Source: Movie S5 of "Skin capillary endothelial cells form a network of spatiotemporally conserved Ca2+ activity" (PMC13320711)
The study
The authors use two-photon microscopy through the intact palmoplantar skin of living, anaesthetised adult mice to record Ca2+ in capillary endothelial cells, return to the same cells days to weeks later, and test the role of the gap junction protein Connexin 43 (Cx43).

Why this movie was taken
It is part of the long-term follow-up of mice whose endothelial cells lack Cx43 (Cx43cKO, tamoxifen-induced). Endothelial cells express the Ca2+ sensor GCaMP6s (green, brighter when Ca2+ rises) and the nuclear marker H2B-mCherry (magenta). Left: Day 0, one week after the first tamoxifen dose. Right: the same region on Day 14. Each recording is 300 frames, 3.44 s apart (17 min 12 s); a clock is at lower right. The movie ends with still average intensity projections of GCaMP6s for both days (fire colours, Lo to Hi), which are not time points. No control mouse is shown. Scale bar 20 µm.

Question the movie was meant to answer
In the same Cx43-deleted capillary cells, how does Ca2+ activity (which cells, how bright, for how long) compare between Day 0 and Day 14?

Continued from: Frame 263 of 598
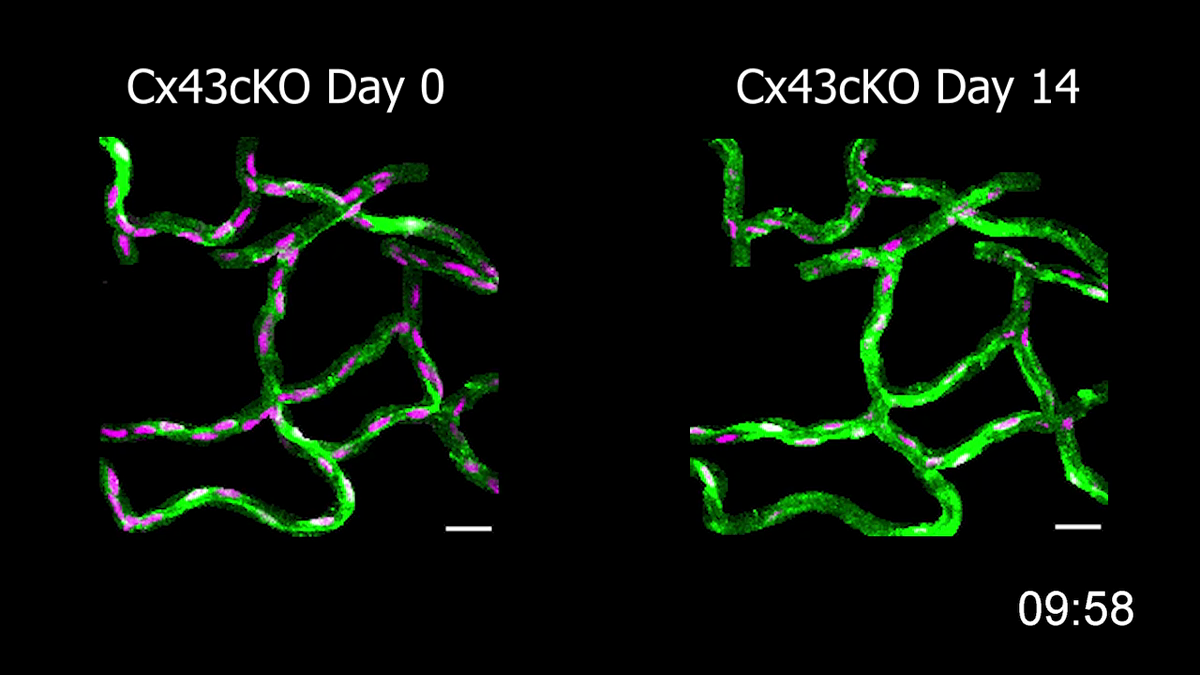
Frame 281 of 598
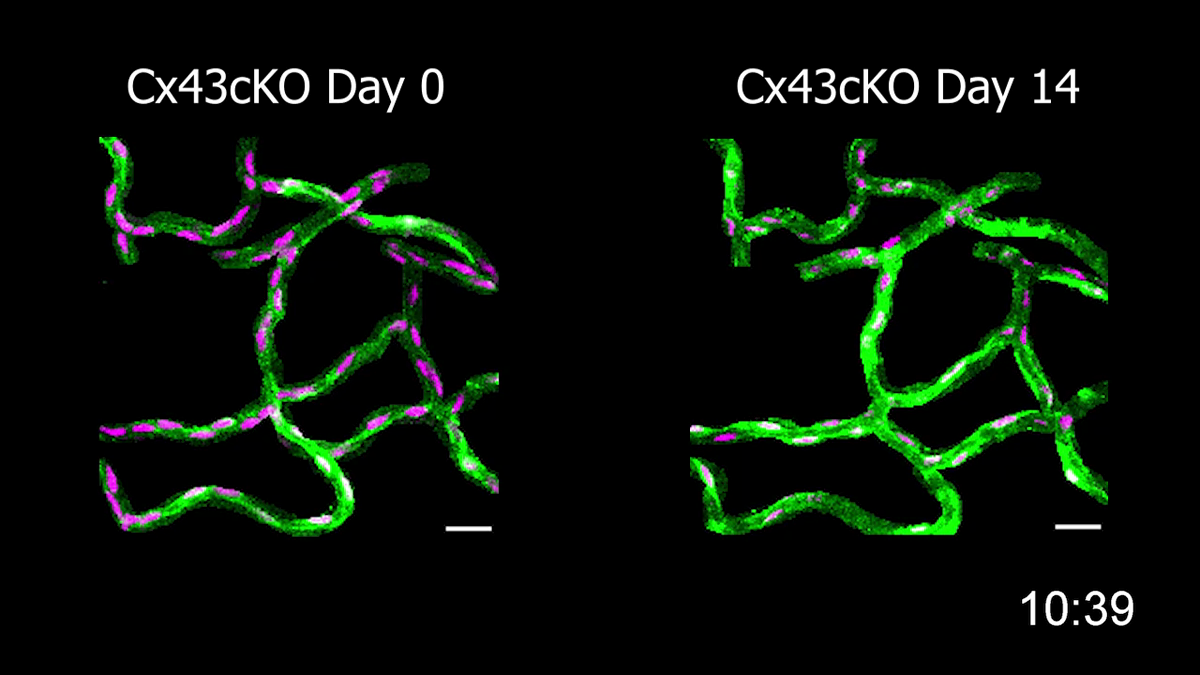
A longer Ca2+ signal in the upper stretch of the Day 14 right-hand vertical capillary ends as the next cell takes over. The stretch, weakened at 09:58, is strong again from 10:02, brightest along one edge, and clears at about 10:40. It was therefore raised for about 65 s with only a partial dip, so a cell that usually fires briefly can also hold its Ca2+, probably with added entry. As it fades, GCaMP6s rises in the limb beyond the bend at 10:36. This adjoining pair, in the same outward direction as near 08:01, makes handover through ATP or remaining connexins plausible, though chance remains possible.

Also on Day 14, the cell right of the upper crossing stays high, the lower-right branch near the loop weakens and the upper-left capillary brightens by 10:39, while the central, oblique and left branches stay elevated.

On Day 0, the lower right-hand vertical cell clears at about 10:10, flickers near 10:25, and cells beyond the lower-right junction are active at 10:20–10:30 and again by 10:39. The upper-left cell weakens, whereas the upper capillary's signal strengthens on its left and extends along its far right end. The loop's right bend strengthens.

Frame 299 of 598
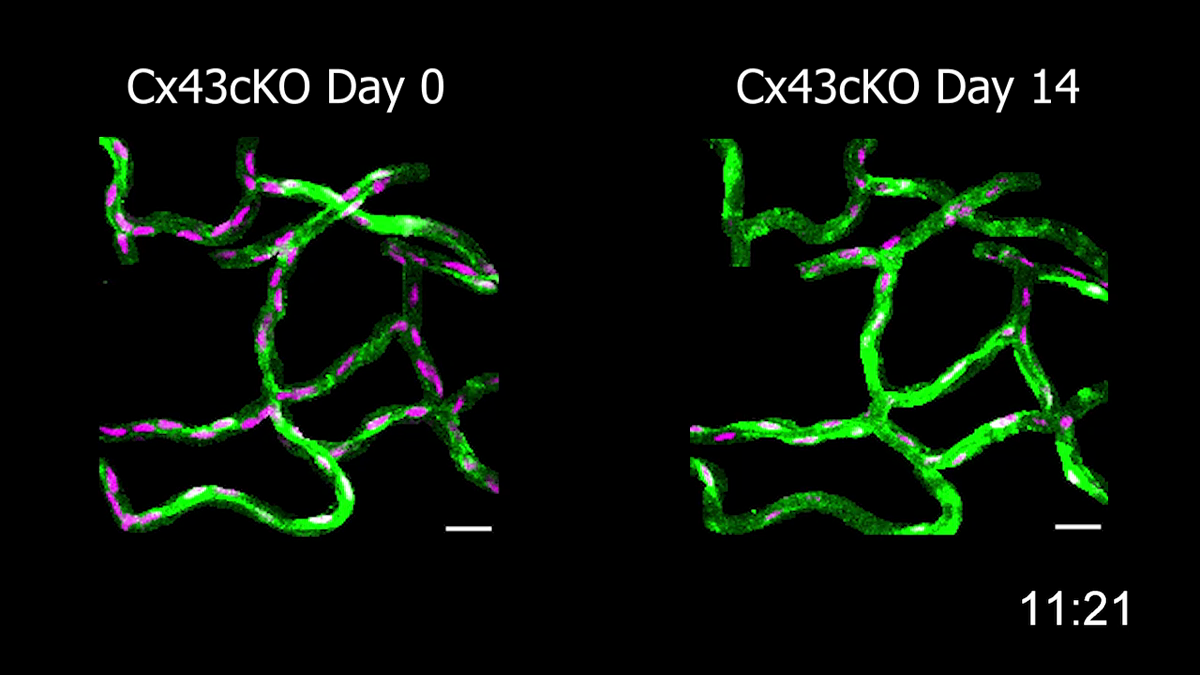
Endothelial cells on Day 0 show how widely Ca2+ signal duration varies within one connected network. The cell where the oblique branch meets the right-hand vertical capillary fires at 11:00 and is dark by 11:07, an event under about 14 s that fits store release cleared promptly by pumps. The branch left of the lower junction also brightens at 10:46 and soon subsides, and the signal beyond the lower-right junction fades by 11:00. Meanwhile the upper capillary strengthens and stays high, as does the loop's right bend, probably with continued Ca2+ entry. By 11:21 the upper-left cell and one on the vessel crossing the upper capillary light up, without a visible path between them.

On Day 14, the upper capillary right of the crossing clears by about 11:00, and its left part lights up by 11:21, suggesting separate cells taking turns. The branch between the lower junctions also strengthens. The central, oblique and left branches remain elevated, the centre beyond eleven minutes, so sustained signalling still involves more of the network on Day 14.

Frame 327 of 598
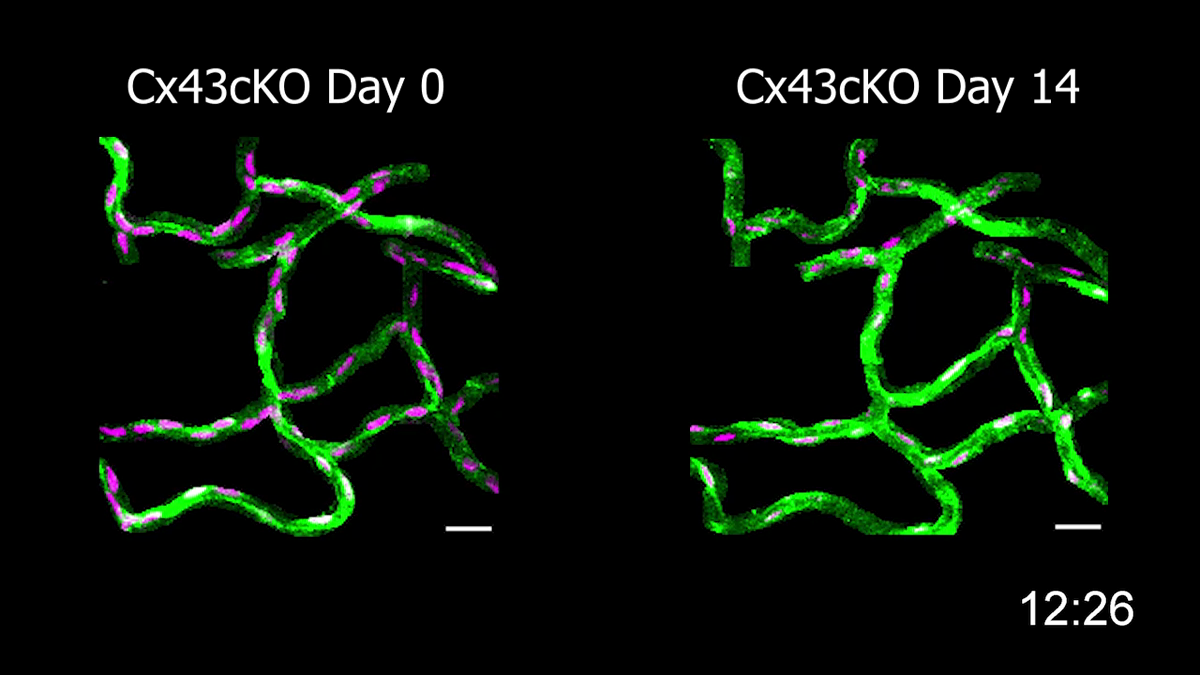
Endothelial cells along the Day 14 upper capillary now activate in sequence, and the later ones hold their Ca2+. The left part was already high at 11:21; by 11:34 GCaMP6s has risen at the crossing and just to its right, where it remains high through 12:26 while the far left part weakens. Adjacent cells are therefore not simply taking turns, as I suggested last time: their signals overlap. Handover through ATP or remaining connexins is possible, as is a shared flow stimulus. Lasting over 50 s, the new signal probably needs Ca2+ entry after store release.

The cell beyond the Day 14 lower-right junction weakens, then by 12:26 the junction and its adjoining cells light up together, along with one edge of the upper vertical stretch. This again hints at local coordination without fixed order. The central plateau exceeds twelve minutes.

On Day 0, the upper-left cell, upper capillary and loop bend stay high, and the lower central stretch strengthens by 12:26, while the cell on the crossing vessel clears by 11:55.

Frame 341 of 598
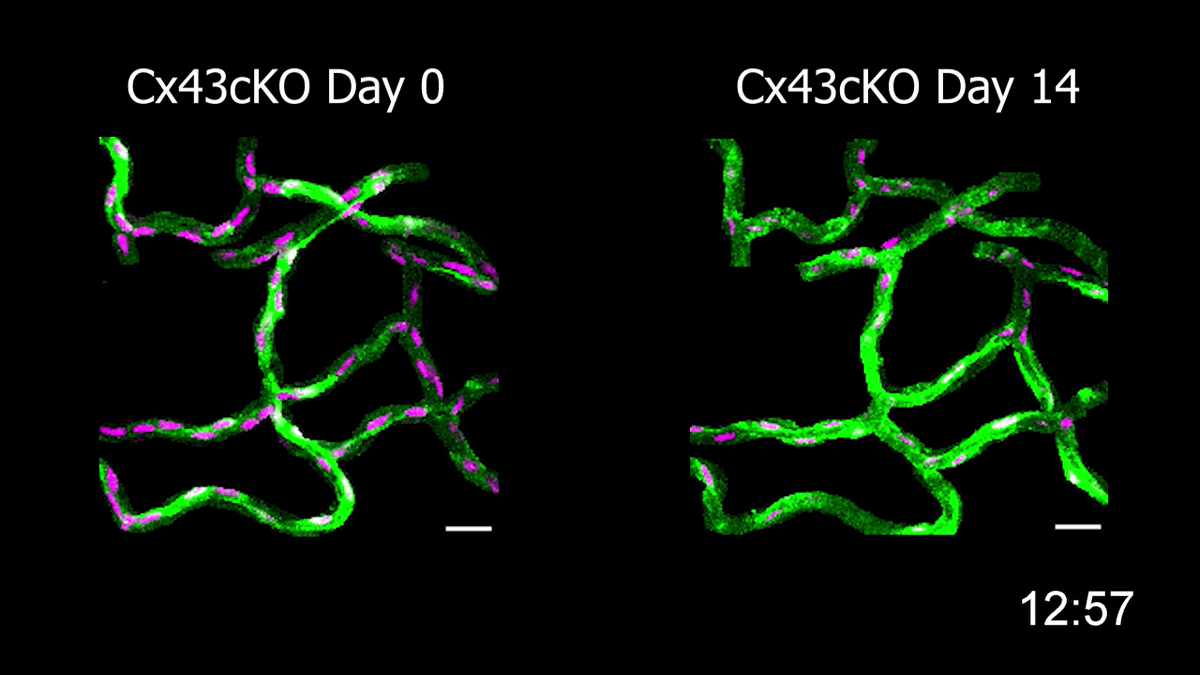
Ca2+ activity now moves in opposite directions on the two days: connected Day 0 cells switch on while several Day 14 cells clear. On Day 0, with the lower central stretch already high, GCaMP6s rises at the top of the central capillary at about 12:30 and in the upper stretch between them by 12:33, so the capillary is raised along nearly its whole length. The vessel crossing the upper capillary, which continues from that top, joins by about 12:40, and the base of the oblique branch by 12:57. The two ends led and the middle joined later, so this is not one front running along the vessel; a shared stimulus such as flow or ATP, or recruitment through remaining connexins, could produce it. The central top and oblique base were also active together around 04:20, so local coordination may recur. The loop stays high, while the lower central stretch weakens a little.

On Day 14, the crossing cells lose signal from about 12:36, and the stretch just right of it has largely cleared by 12:57, ending a signal of roughly 80 s. The lower-right junction cell dims by about 12:40 while the branch below it stays high, so cells that lit up together again clear separately, probably by their own pump and entry balance. The central plateau continues.

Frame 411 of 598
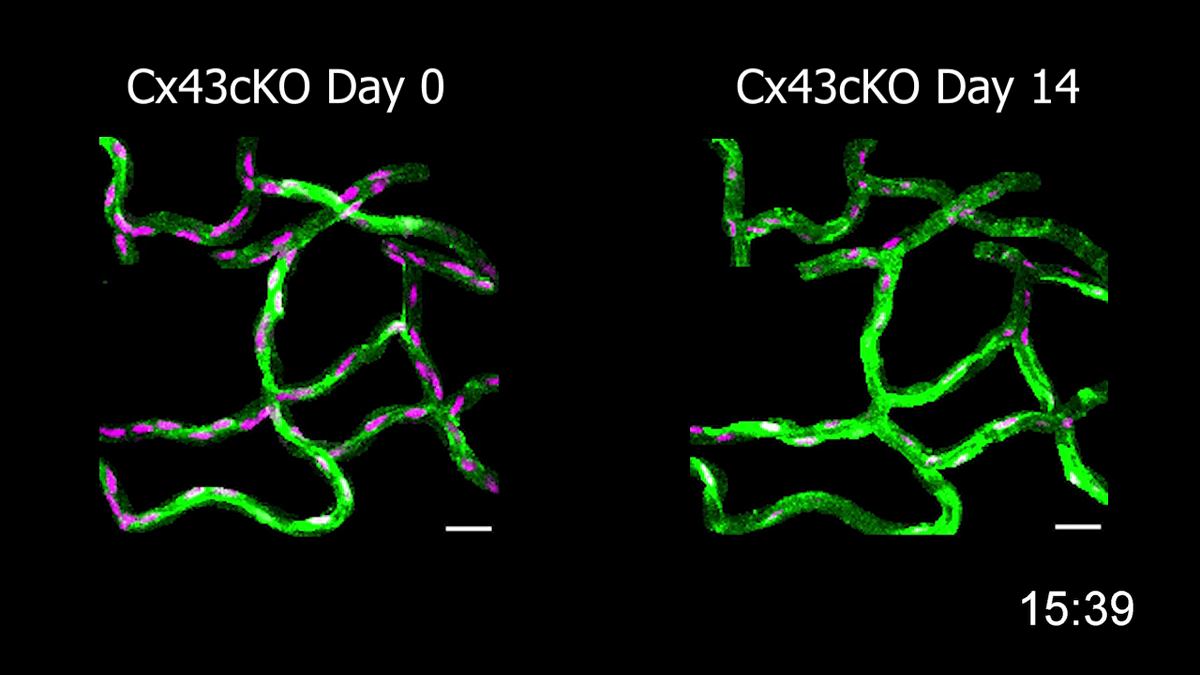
Day 0 cells that switched on together clear, then part of the group fires together again, which strengthens the case for local coordination. GCaMP6s falls at the base of the oblique branch and along the crossing vessel by 13:24, and in the upper central stretch by 13:52. At 15:12 the upper central stretch relights and the oblique branch brightens along one edge; the central top and the right-hand vertical segment join within about 7 s. A shared stimulus such as flow or ATP, or remaining connexins, could link them, and near-simultaneous onset suits a shared stimulus at least as well as spread. Their endings differ: the upper central stretch is still high at 15:39, the others have mostly faded, and the cell where the oblique branch meets the right-hand vertical capillary fires briefly instead. The Day 0 cell beyond the lower-right junction is active at 13:24, quiet at 13:52 and active again by 14:20, fitting repeated store release and refilling. The lower central stretch is low from about 14:00 to 14:38, then fires intermittently, while the loop remains high.

On Day 14, the upper-left network fires for about 40 s from 13:35 without involving the rest. The central and oblique cells hold raised Ca2+, the centre beyond fifteen minutes, probably through continued entry, and the left branch and the loop's left end strengthen by 15:39.

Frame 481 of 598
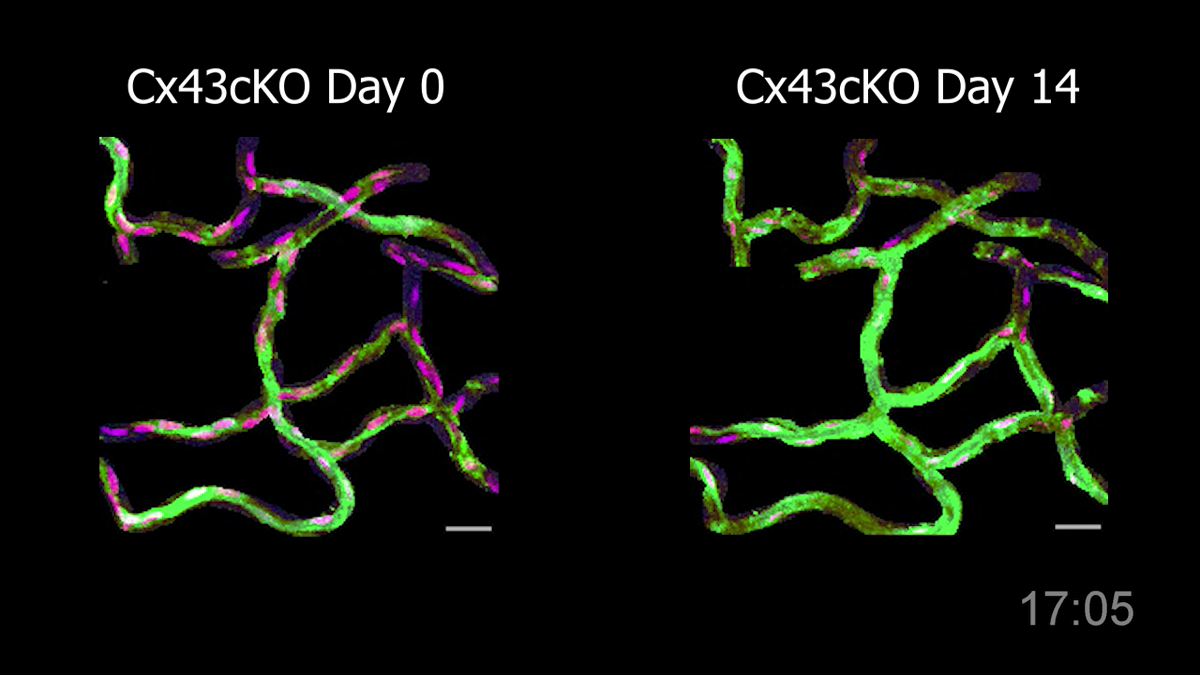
Capillary endothelial cells finish the recording with the same mixture of brief and sustained Ca2+ signals, without a network-wide shift. On Day 0, the cell where the oblique branch meets the right-hand vertical capillary clears by about 15:46, and GCaMP6s rises at the loop end of the branch between the lower junctions at 16:07. The right-hand vertical segment, already partly raised by 16:10, peaks along one edge at 16:24, when that branch's far end shows only a weak rise; these signals largely subside by 16:58. With so little signal between the two sites, separate release is at least as likely as handover through ATP or remaining connexins. The upper central stretch ends its signal at about 16:17 while cells just below stay high; the loop's right bend weakens but its left part persists.

On Day 14, the central, oblique and left-branch cells stay elevated to 17:05, so the central plateau spans essentially the whole recording, probably through continued Ca2+ entry. The stretch between the lower junction and the loop rises from about 16:03 and stays up to the end, a new sustained signal beside the old one. The later tint, with the clock stopped, is the fade into averages, not a Ca2+ change.

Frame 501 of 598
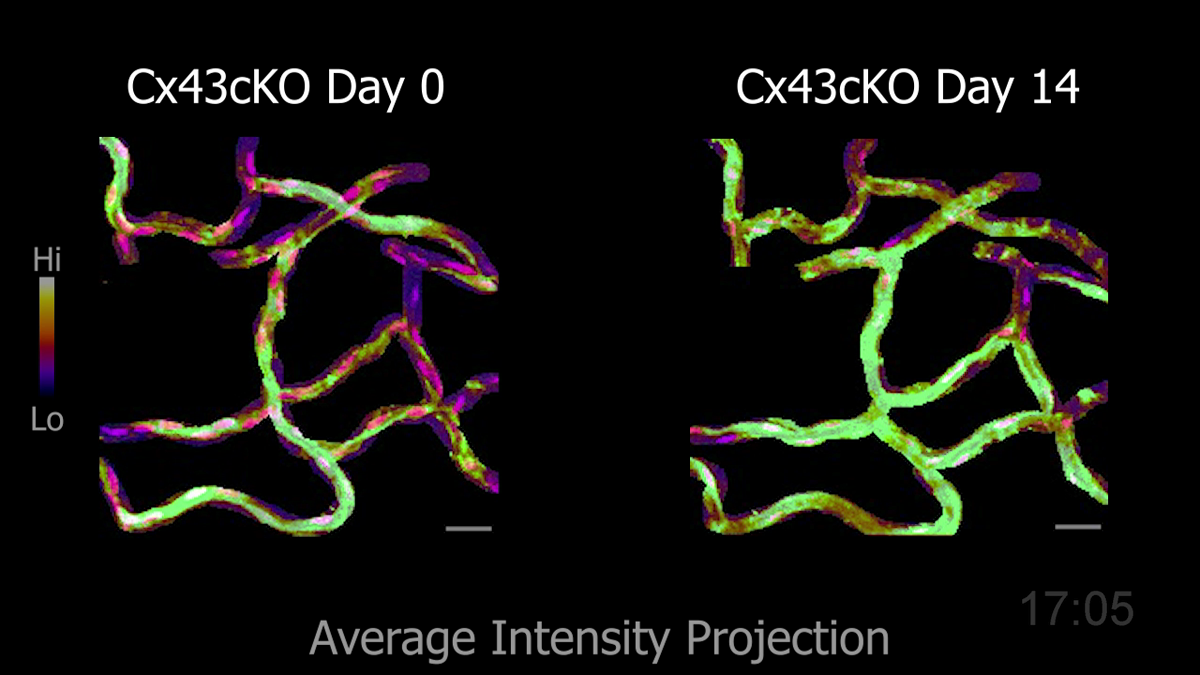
The endothelial cells show no new Ca2+ activity here: the clock stays at 17:05 while the last recorded moment blends into the time-averaged GCaMP6s. The average asks a different question, namely how much Ca2+ signal each cell carried over the 17 minutes. It favours cells with long plateaus and dilutes brief release, and a high baseline or more sensor would look the same.

Even in this mixed view, the upper stretch of the Day 14 right-hand vertical capillary stays low although it fired repeatedly, as expected if pumps cleared each event quickly. The Day 14 central, oblique and left-branch cells stay high, fitting the plateaus followed earlier, while on Day 0 high signal is concentrated in the upper capillary, lower central stretch and loop. Because the final live frame still contributes, these patterns are provisional until the blend completes, and without a control mouse they cannot assign the Day 14 difference to Cx43 loss.

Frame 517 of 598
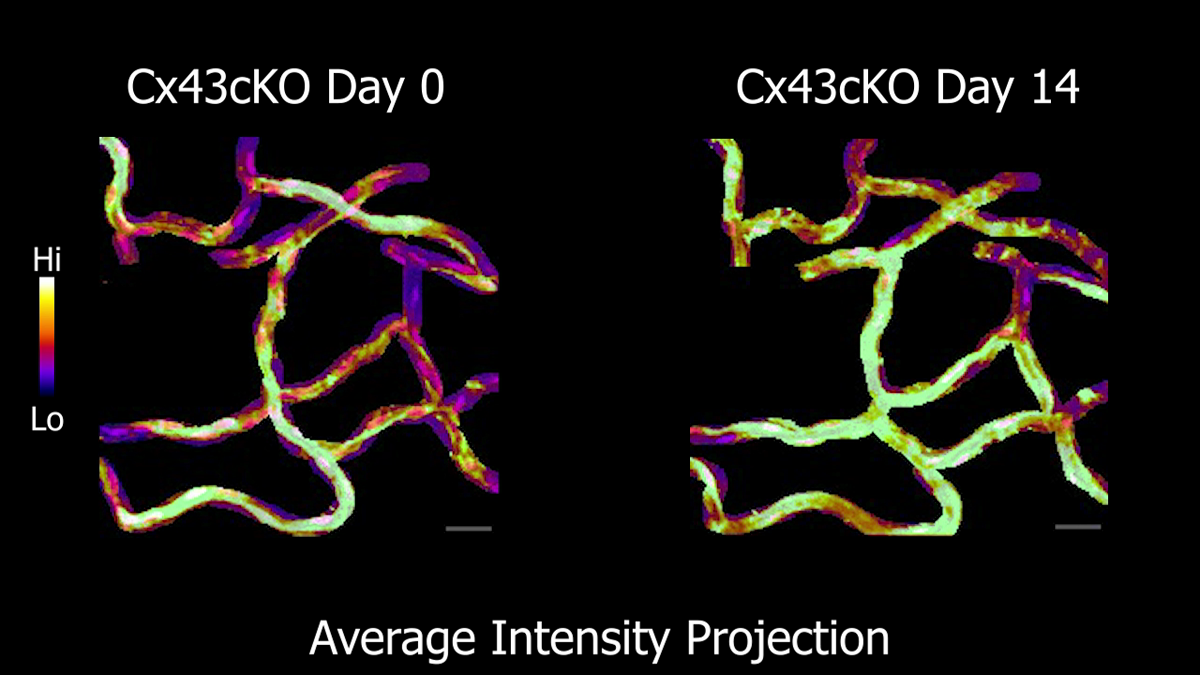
The endothelial cells show no new Ca2+ activity, because the recording is over and the last live moment is still fading into the time-averaged GCaMP6s. As the average gains weight, it suggests that Ca2+ load changed differently from cell to cell rather than rising everywhere. The Day 14 central, oblique, left and lower-right branches carry more signal than on Day 0, whereas the upper capillary, among the most active vessels on Day 0, is only intermediate on Day 14. Part of the lower loop also looks lower on Day 14. A sensor or depth change affecting the whole field equally would not readily explain both gains and losses, though local depth differences could.

The Day 0 upper-left cell also ranks high, fitting its long activity after 09:17, so it belongs with the sustained cells I listed last time. Some live signal still contributes, so intermediate levels remain provisional.

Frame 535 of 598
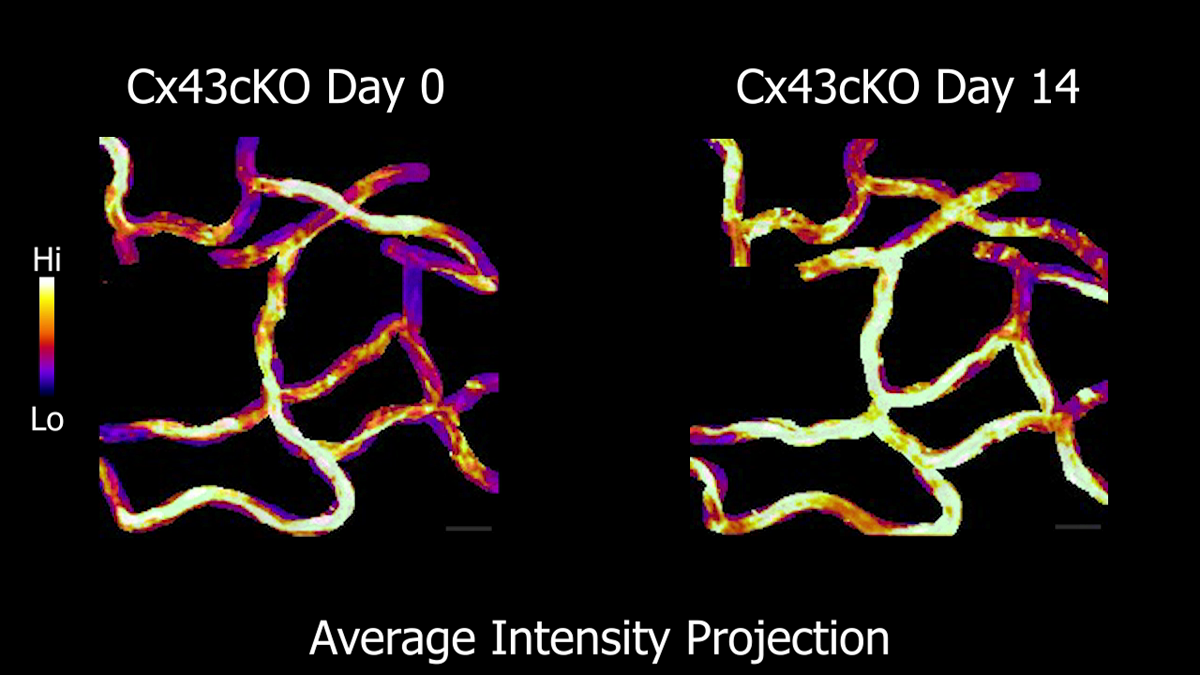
The endothelial cells show no new Ca2+ activity, but with the live moment almost faded out, the average supports the earlier ranking: the gains in the Day 14 central, oblique, left and lower-right branches persist, as does the lower signal in the upper capillary and part of the loop. These differences therefore do not come from the final live frame.

Neighbouring cells also keep very different averages. On Day 0, the middle of the left branch is high beside a low far end, and the upper right-hand vertical stretch stays near the bottom of the scale. Neighbours evidently did not even out their Ca2+ over 17 minutes, probably because each cell's entry and pump clearance outweigh any exchange, though uneven sensor expression could contribute. On Day 14 that vertical stretch is only slightly higher despite repeated firing, showing how weakly brief release registers here. Many Day 14 plateau cells sit near the top of the scale, so differences among them may be hidden.

